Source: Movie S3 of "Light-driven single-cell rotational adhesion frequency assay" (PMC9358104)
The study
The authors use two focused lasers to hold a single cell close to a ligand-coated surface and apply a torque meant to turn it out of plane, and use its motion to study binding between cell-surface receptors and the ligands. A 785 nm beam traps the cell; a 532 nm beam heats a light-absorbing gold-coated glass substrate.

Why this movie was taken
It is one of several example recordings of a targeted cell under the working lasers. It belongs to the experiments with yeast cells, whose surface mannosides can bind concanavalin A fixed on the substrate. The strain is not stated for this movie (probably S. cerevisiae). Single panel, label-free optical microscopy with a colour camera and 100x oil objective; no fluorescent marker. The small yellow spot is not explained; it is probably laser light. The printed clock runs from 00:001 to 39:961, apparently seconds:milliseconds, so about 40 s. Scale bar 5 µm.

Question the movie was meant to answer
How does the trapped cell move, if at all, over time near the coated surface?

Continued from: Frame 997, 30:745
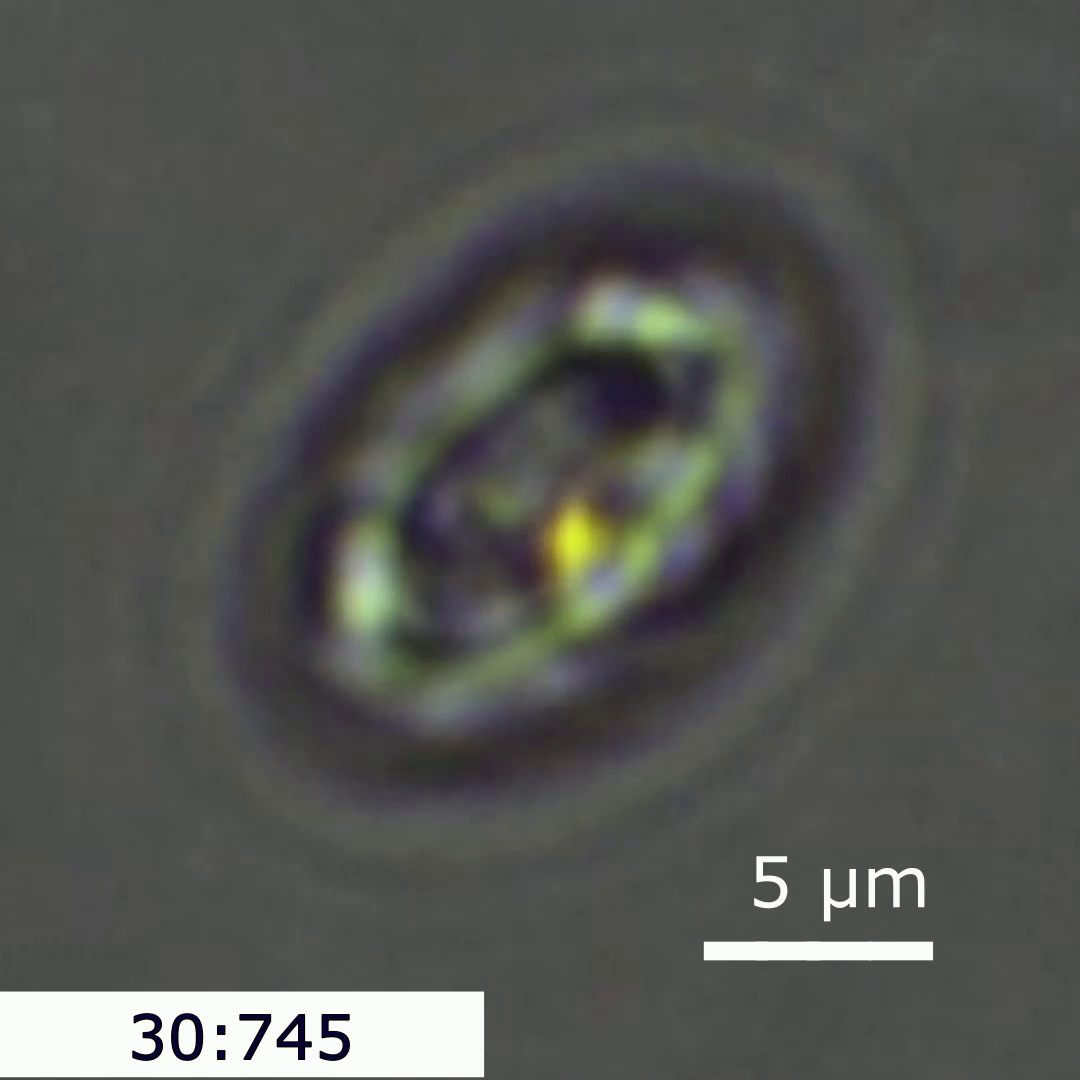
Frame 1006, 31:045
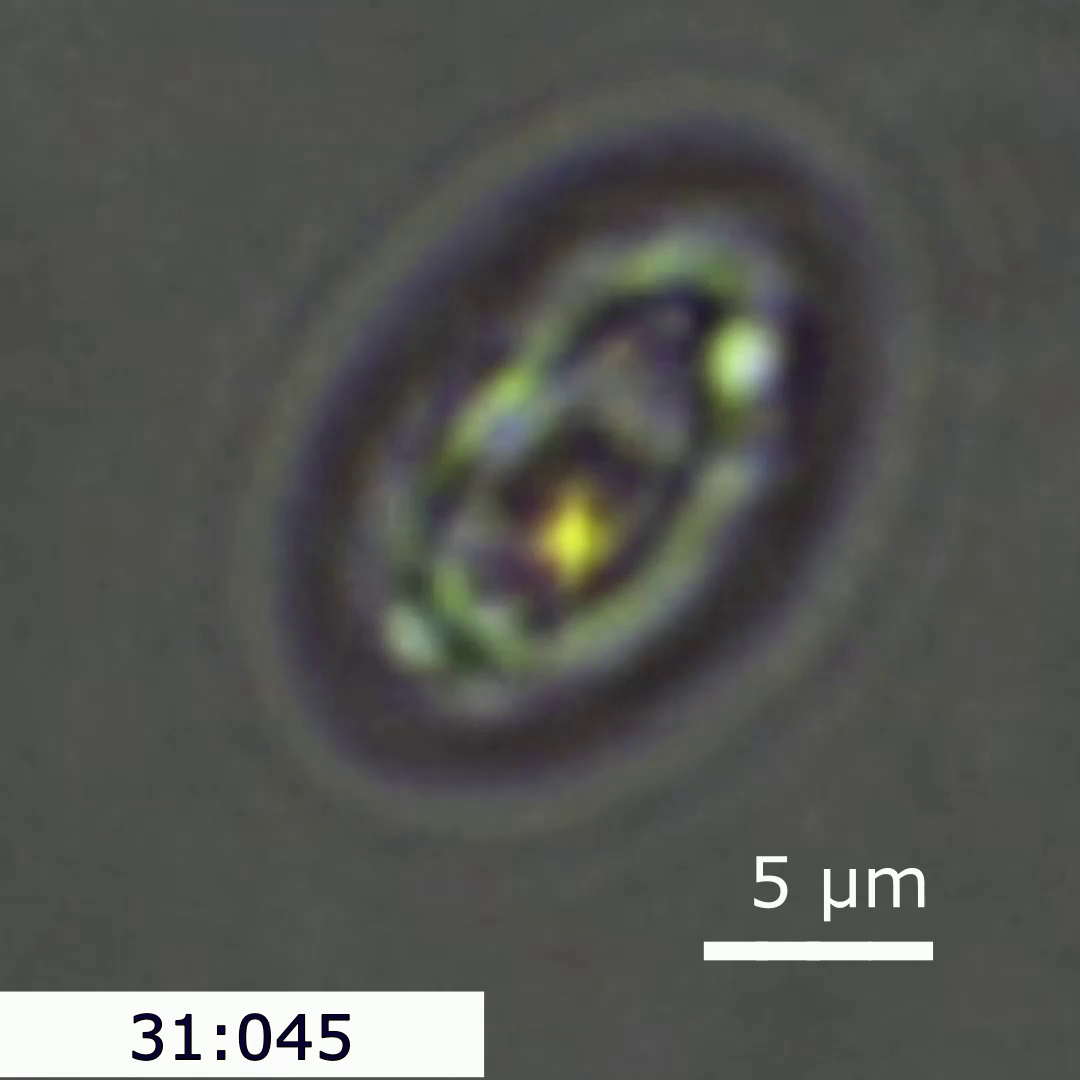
The yeast cell has resumed rolling out of plane, so the hold that began at 26:337 is now fully broken. In 0.3 s it makes about a third of a turn around its long axis: the flank granules leave the side by the probable laser spot and similar bodies appear on the opposite flank, while the bright upper body ends up on the other side of its pole. Nearly all of this happens after 30:845, and the pace is already that of the earlier full rolls.

The long axis also swings roughly 8° further toward upright, and the body shifts about 1 µm, leaving its centre some 0.7 µm farther from the spot. Roll, swing and shift came together after the earlier long hold too. Either a change in how the cell sits in the beam restores the rolling torque, or the cell lurches outward because a resistance has just given way. Breaking mannose-concanavalin A bonds could therefore have helped free it, and no lasting tether resists rolling now.

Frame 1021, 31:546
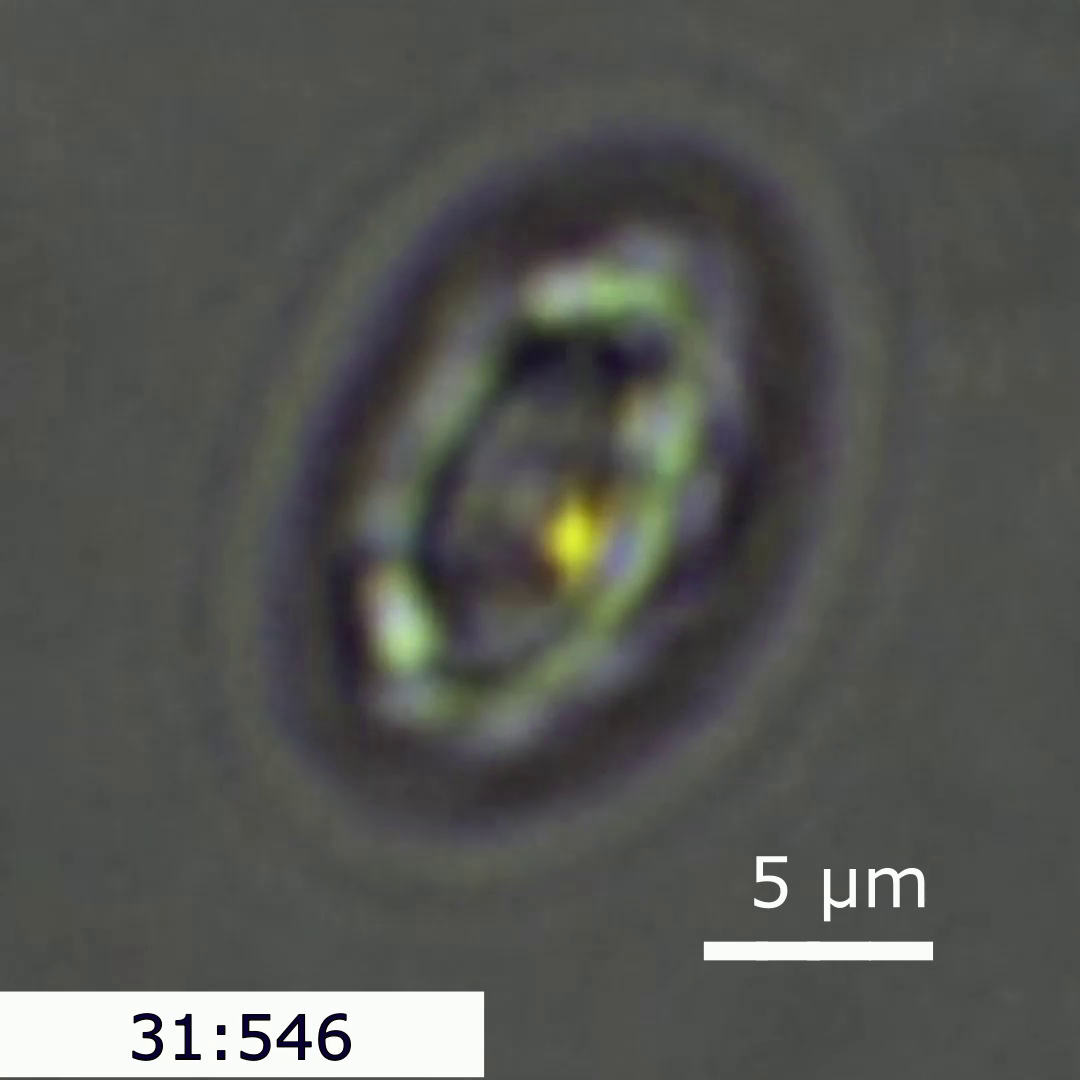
The yeast cell keeps rolling about its long axis, making about 0.7 of a turn in 0.5 s and completing one full roll about 0.7-0.8 s after the hold broke. The flank granules move inward at 31:145, lie over the interior by 31:246 and reach the opposite flank, beside the probable laser spot, by 31:446. The upper bright body meanwhile crosses to the other side of its pole. Bodies at both poles shift in step with the granules, so the organelles turn with the wall as one rigid body.

The cell passes the face of its first long hold near 31:145 and that of its second near 31:446, and stops at neither. As after the first hold, orientation alone does not stop it; arrest probably also needs a particular position in the beam, or mannose-concanavalin A bonds that form only on some passes. Chance binding of this kind is expected when each wall patch spends only a short time near the surface. The long axis swings about 11° toward upright and the centre returns about half a micrometre toward the spot, as trap force would do. No lasting tether resists this roll.

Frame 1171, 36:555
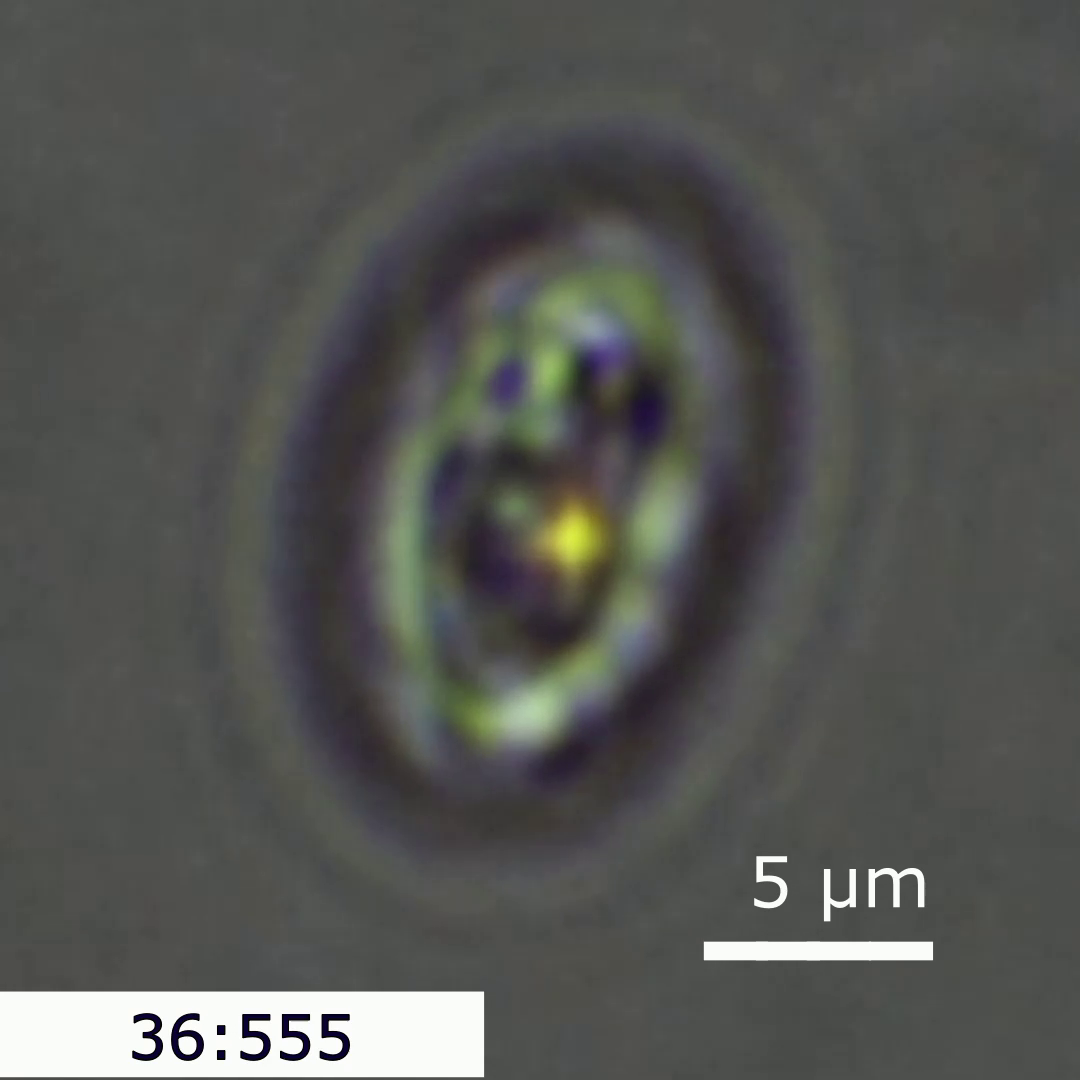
The yeast cell rolls about two-thirds of a turn more and stops at 32:0, showing a third face, roughly a quarter-turn from each of its two long holds. A granule cluster lies below the upper pole, with a bright flank body and a small granule on either side of the probable laser spot. This arrangement then stays fixed through 36:555, a hold of about 4.5 s. Rolling went from full pace to nothing within about 0.1 s, and a cell that normally turned every 0.75 s has missed some six turns.

The cell still rocks in plane: its long axis swings a few degrees toward upright by 34:051, returns by 34:852, then swings roughly 10° upright again by the end, mostly after 35:754. It turns rigidly near the spot, somewhat more than Brownian motion should produce.

With the one-second stop near 15 s, four holds have now come at four different roll angles. No single preferred orientation or sticky patch explains them. Mannose-concanavalin A bonds forming by chance at different wall patches could resist rolling yet permit rocking. Several stable trap orientations could too, but the cell has rolled freely through all of these angles.

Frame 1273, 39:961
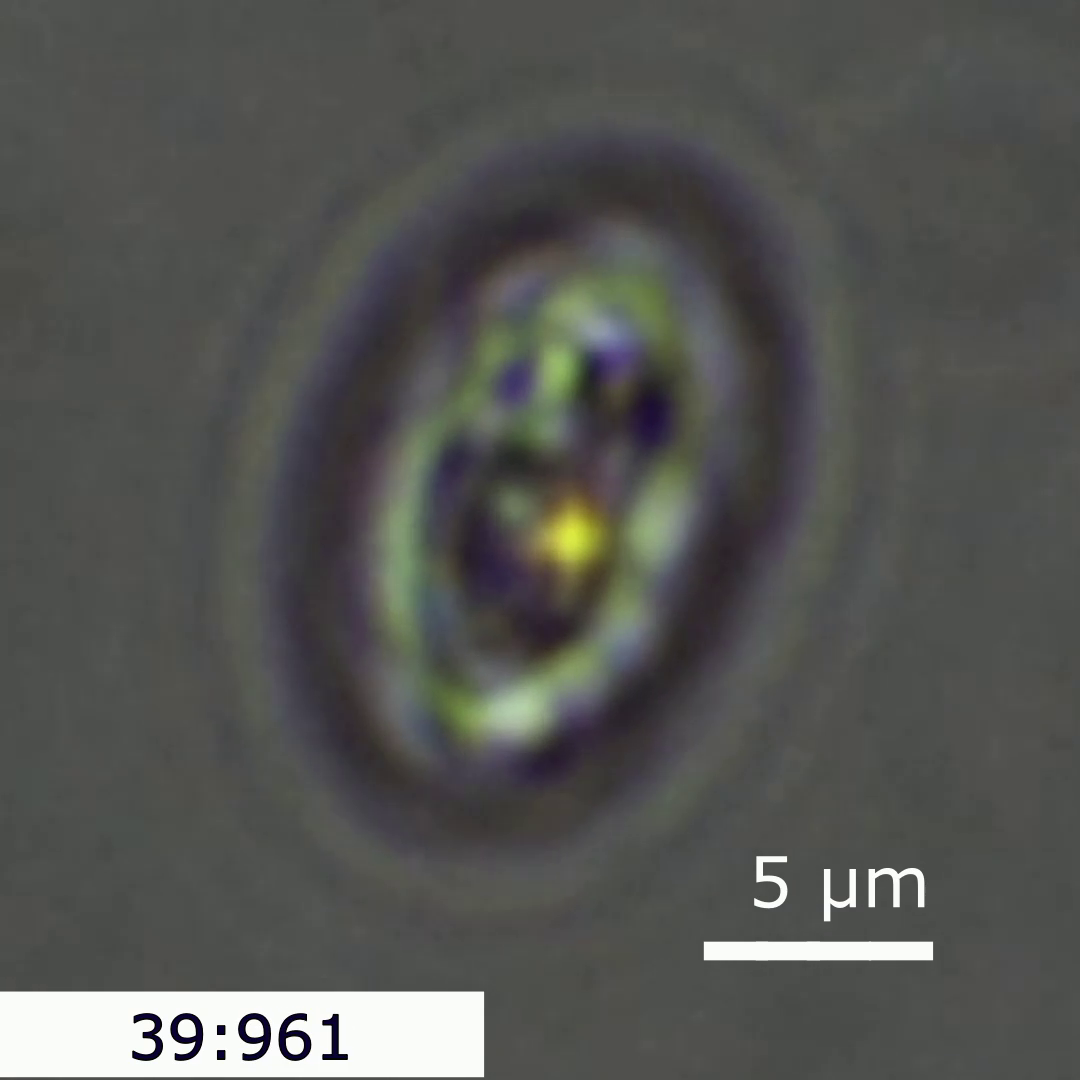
The yeast cell ends the recording arrested, neither rolling out of plane nor clearly swivelling. The face held since 32:0 persists through 39:961, with the granule cluster below the upper pole and the bright flank body unchanged at every 0.1 s step. This makes the hold about 8 s, the longest so far. The long axis drifts by only about 3-5° over 3.4 s, so the earlier larger rocking has died away.

That in-plane drift is about what Brownian turning allows a free cell of this size, so it shows that torque about the beam axis has faded rather than that the swivel is blocked. The roll is different: it stays fixed for about ten times the period of a turn, so either the rolling drive has ceased or something balances it. Mannose-concanavalin A bonds could do this, perhaps accumulating as contact time grows. Closer contact with the surface, adding drag, or a stable trap orientation could look similar. Adhesion is plausible but unproven: the cell does not break free before the end, and a bare-surface or free-mannose control would be needed to separate these causes.

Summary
A yeast cell's surface mannosides can bind concanavalin A on the substrate beneath it. The cell has no motor for turning, so its rotation comes from outside, probably mainly from heat-driven flow: in this type of set-up, thermo-osmotic flow from the 532 nm-heated substrate powers the roll while the 785 nm beam traps the cell [PMC10189788]. It rolled out of plane about its long axis, in one direction, once per 0.73-0.75 s for the first 18 s, about 22 turns. Halts of 0.1-0.3 s and one of 0.9 s (14:5-15:4) interrupted this. From 18:2 to 24:4 it held one face while swivelling some 80° in plane around the probable laser spot. It rolled about two and a half turns at the old pace, held nearly the opposite face from 26:3 to 30:7 with a small slip near 29:7, rolled 1.7 turns, and held a third face from 32:0 to the end at 39:961. The organelles kept their spacing, so the cell moved as a rigid body.

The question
The movie shows clearly how the cell moves. It rolls at a steady rate, stops abruptly, restarts at full rate in the same direction, swivels in plane during most long holds, and shifts by 1-2 µm while remaining trapped. The recording's own title is "Single cell transient adhesion", so the authors read the holds as adhesion. Two of their other recordings fit that reading. One cell rolled for about 40 s, once per 1.05 s, without a hold, so the lasers alone need not stop a yeast cell. In another, periods labelled "Adhesion" also show a fixed face while the long axis swivels by about 28°. Still, this movie contains no bare surface, free sugar or laser readout, so altered torque, trap orientation and surface drag are not excluded as causes of the stops.

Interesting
1. The holds block rolling yet often permit swivelling, with a pivot within about 0.1-0.4 µm of the laser spot in the main swivels. A small adhesive patch under the beam that can twist could do this, as could trap alignment. I am confident of the motion, not the cause. Free mannose or a bare surface should abolish the holds if bonds cause them.

2. The four holds of about a second or more came at four different roll angles, roughly quarter-turns apart, and the cell passed each angle many times without stopping. That argues against one preferred orientation or one sticky patch and favours chance binding at several places on a mannan coat; a cell with several weakly stable optical orientations is the main alternative. Confidence is high for the different faces, low for the cause. Bud scars, which are rich in chitin [PMC7389267], might interrupt the coat. Labelled concanavalin A and a chitin stain, imaged after tracking, would test this.

3. Hold times ranged from 0.1-0.3 s through 0.9, 4.4 and 6.2 s to at least 8 s, a wide spread that could reflect one or few bonds versus clusters. For urinary yeast binding through chitin, the same method gave off-rates of 6.8 and 1.6 per second [PMC10189788], close to the short halts only. Confidence is low from one cell; many cells at several ligand densities would test whether long holds need many bonds.

4. The dense bodies showed no clear independent movement during holds lasting seconds. They may be anchored, or the cytoplasm may be stiff from starvation or heating. Confidence is low, because slow movement could be missed. Lipid and viability dyes, with particle tracking at several laser powers, would test this.

